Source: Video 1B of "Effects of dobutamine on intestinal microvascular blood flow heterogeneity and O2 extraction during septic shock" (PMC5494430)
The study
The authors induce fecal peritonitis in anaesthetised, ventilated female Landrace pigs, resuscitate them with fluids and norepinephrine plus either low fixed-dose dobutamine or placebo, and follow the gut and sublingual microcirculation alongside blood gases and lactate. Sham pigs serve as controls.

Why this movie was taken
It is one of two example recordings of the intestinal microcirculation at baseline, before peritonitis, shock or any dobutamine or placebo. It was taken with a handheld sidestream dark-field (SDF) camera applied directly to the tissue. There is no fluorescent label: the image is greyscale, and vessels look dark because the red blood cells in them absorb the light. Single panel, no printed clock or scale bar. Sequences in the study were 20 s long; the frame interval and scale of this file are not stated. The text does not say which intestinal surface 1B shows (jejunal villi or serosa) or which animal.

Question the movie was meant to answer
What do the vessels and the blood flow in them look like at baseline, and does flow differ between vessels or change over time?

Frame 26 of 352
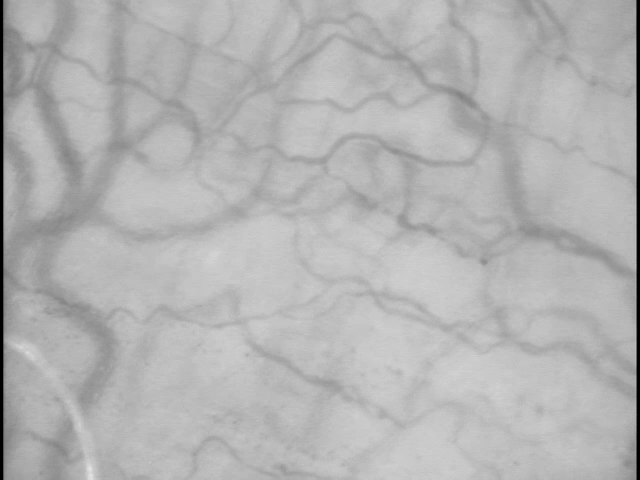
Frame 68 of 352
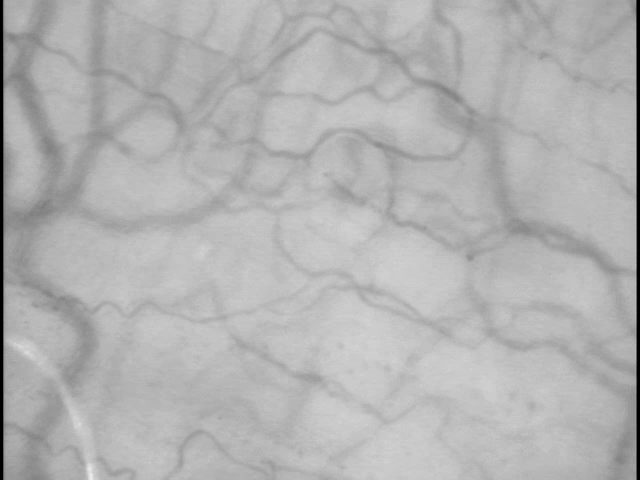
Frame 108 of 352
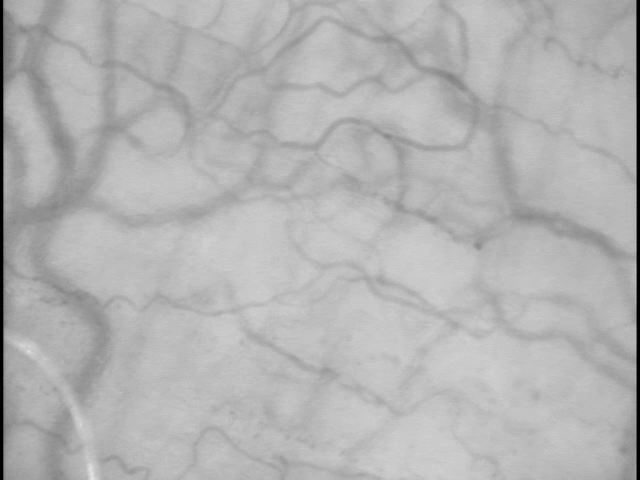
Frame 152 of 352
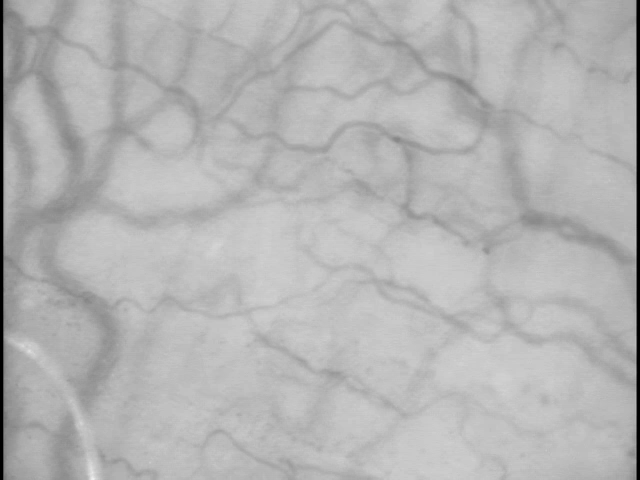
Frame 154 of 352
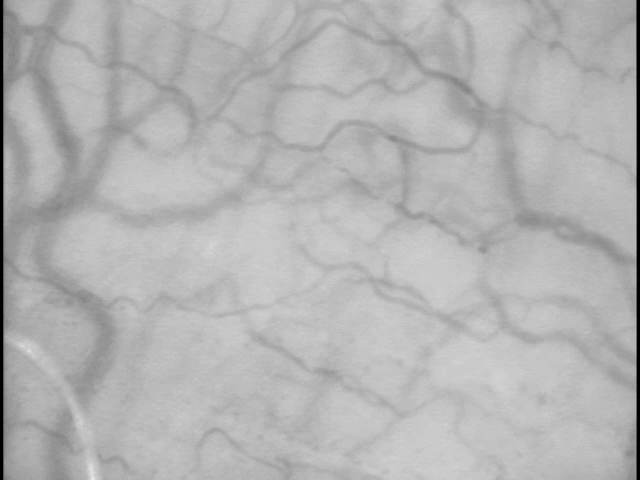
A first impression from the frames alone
One capillary repeatedly drops to about a quarter of the loop's speed and recovers while the adjoining loop stays fast. Seen (by frame-to-frame following in the notes): slow phases at about frames 19-37, 109-127 and 181-240, with pale gaps and packed trains travelling toward the junction, then recovery to about two-thirds of loop speed. The loop does not slow in step and nearby wide vessels keep their calibre. Known: branch-point red-cell partitioning and stiff leukocytes can change resistance in a single capillary. Inference: the control or obstruction is local to this capillary. This matters because single-vessel intermittency in a healthy baseline would add to the flow heterogeneity later attributed to sepsis.

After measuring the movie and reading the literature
One healthy gut capillary slows while its loop doesn't
In one pig's gut-wall recording made before sepsis, red cells in one small vessel slowed three times to roughly a quarter of the speed in the nearby loop while that loop stayed fast, but the movie cannot tell why.

What could not be tested comes first: there is no second baseline serosa movie, no white-cell label, no pressure record and no usable width for the slow capillary. The cause is therefore open, and everything below is one capillary in one animal with three episodes.

The field looks like serosa; its companion baseline movie shows villi. With the tissue held still, the oblique path is two vessels meeting at a node. A branch drops from the arched loop to the node, a capillary continues to the junction, and a thin upper vessel links the node back to the loop further downstream.

The slowing is seen. Red cells in the lower capillary move at 5.1 +/- 1.6 px/frame in 6 of 28 windows (about frames 21-33, 117, 201-225) and at 13.4 +/- 3.2 in the other 22. Line-fitted streaks agree: 4.4-6.1 against 14-18. The downstream loop stays at 19-24 in 6 of 6 slow windows. Known injected speeds were recovered, and onsets avoid the inferred keyframes. The third phase is shorter than first described, and two slow windows have wide error ranges.

The reading that control is local to this capillary is only partly supported. The loop is indeed spared, but the feeding branch is also slow in 5 of 6 slow windows, against 3 of 22 others. Stiff white cells are not favoured: pale slow objects are present in 3 of 6 slow and 10 of 22 other windows. Packed trains and plasma gaps do cross during the episodes, so passive sharing of red cells at the branch points is the best guess, at about 45%.

The thin bridge shows cells creeping and reversing. Its mean motion is away from the node in 6 of 6 slow windows, but also in 10 of 22 others; of 9 clearly backward windows, 5 are not slow. The correlation with capillary speed falls from 0.45 to 0.18 without the last four windows. I no longer use it to locate the cause. Ventilation fits three cycles but not the fourth.

Figures 1-4 of the paper plot no single serosal vessel; serosa is summarised in Table 2, where baseline perfusion was 97-100% in two groups but 68.7% in shams. Transient single-capillary slowing is known in brain, and reversing bridges are predicted by models. What is left as new is one measured example in gut serosa. It cannot show how much such slowing adds to heterogeneity attributed to sepsis. Next test: several minutes of baseline serosa with labelled white cells and airway pressure recorded.

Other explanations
1. White cell lodging or rolling in the lower capillary: about 20%. For: pale slow tracks in that segment. Against: by eye-set intervals they are present in 3 of 6 slow and 10 of 22 other windows, so no association. Cell identity untested.
2. Resistance rise beyond node B, with the bridge as pressure gauge: about 10% as a distinct account. For: bridge mean speed is negative in 6 of 6 slow windows (mean -0.37 against +0.15, shift p 0.036), and none of 11 clearly forward windows is slow. Against: 10 of 22 other windows are also negative; of 9 clearly backward windows 4 are slow and 5 are not. Correlation with lower speed is 0.45 (p 0.071 by the corrected count; 0.037), 0.18 (p 0.21) without the last four windows, -0.32 among non-slow windows before f290.
3. Ventilation or probe pressure: about 15%. For: tissue jumps every about 91 frames (f64, 154, 245, 337) and slow starts about 90 apart. Against: 3 of 4 cycles only; the fourth is 19 px/frame; fold p 0.29.
4. Active narrowing: about 5%. Loop width steady within about 1 px; slow capillary not measurable.
5. Artefact: about 5%. Fast texture is compression-limited, but the slow and fast streaks and loop agree in the same frames.

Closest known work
PMC12340613 (opened, passages), nearest: single-capillary stalls in mouse cortex, with an anecdotal slow episode without full stall and altered flux in neighbours. Same: local transient slowing. Differs: brain, oxygen imaging.
PMC9270315 (opened, passages): model of a redundant vessel between two branches, with bistable direction and self-sustained oscillation; it cites Kiani 1994 and Kimura 1996, not opened. Same: bridge layout. Differs: theory only.
PMC8962364 and PMC6750893: abstracts seen only; leukocyte-linked stalling and red-cell balancing of bifurcations in brain.
Left as new: one measured example in porcine gut serosa, with a reversing bridge alongside.

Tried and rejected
Bridge as pressure gauge: lead reading in my first draft, demoted because 5 of 9 clearly backward windows are not slow and rho falls to 0.18 without the last four. White-cell plug: also demoted, 3 of 6 against 10 of 22 windows. Ventilation locking: 3 of 4 cycles, p 0.29. Capillary width: fit failed. Darkness as haematocrit: slow drift only. Unrestricted speed peak: caught pale objects at 1 px/frame, so search limited to 2 or more. Avascular persistence test returned no number. 3B replicate: not decisive.

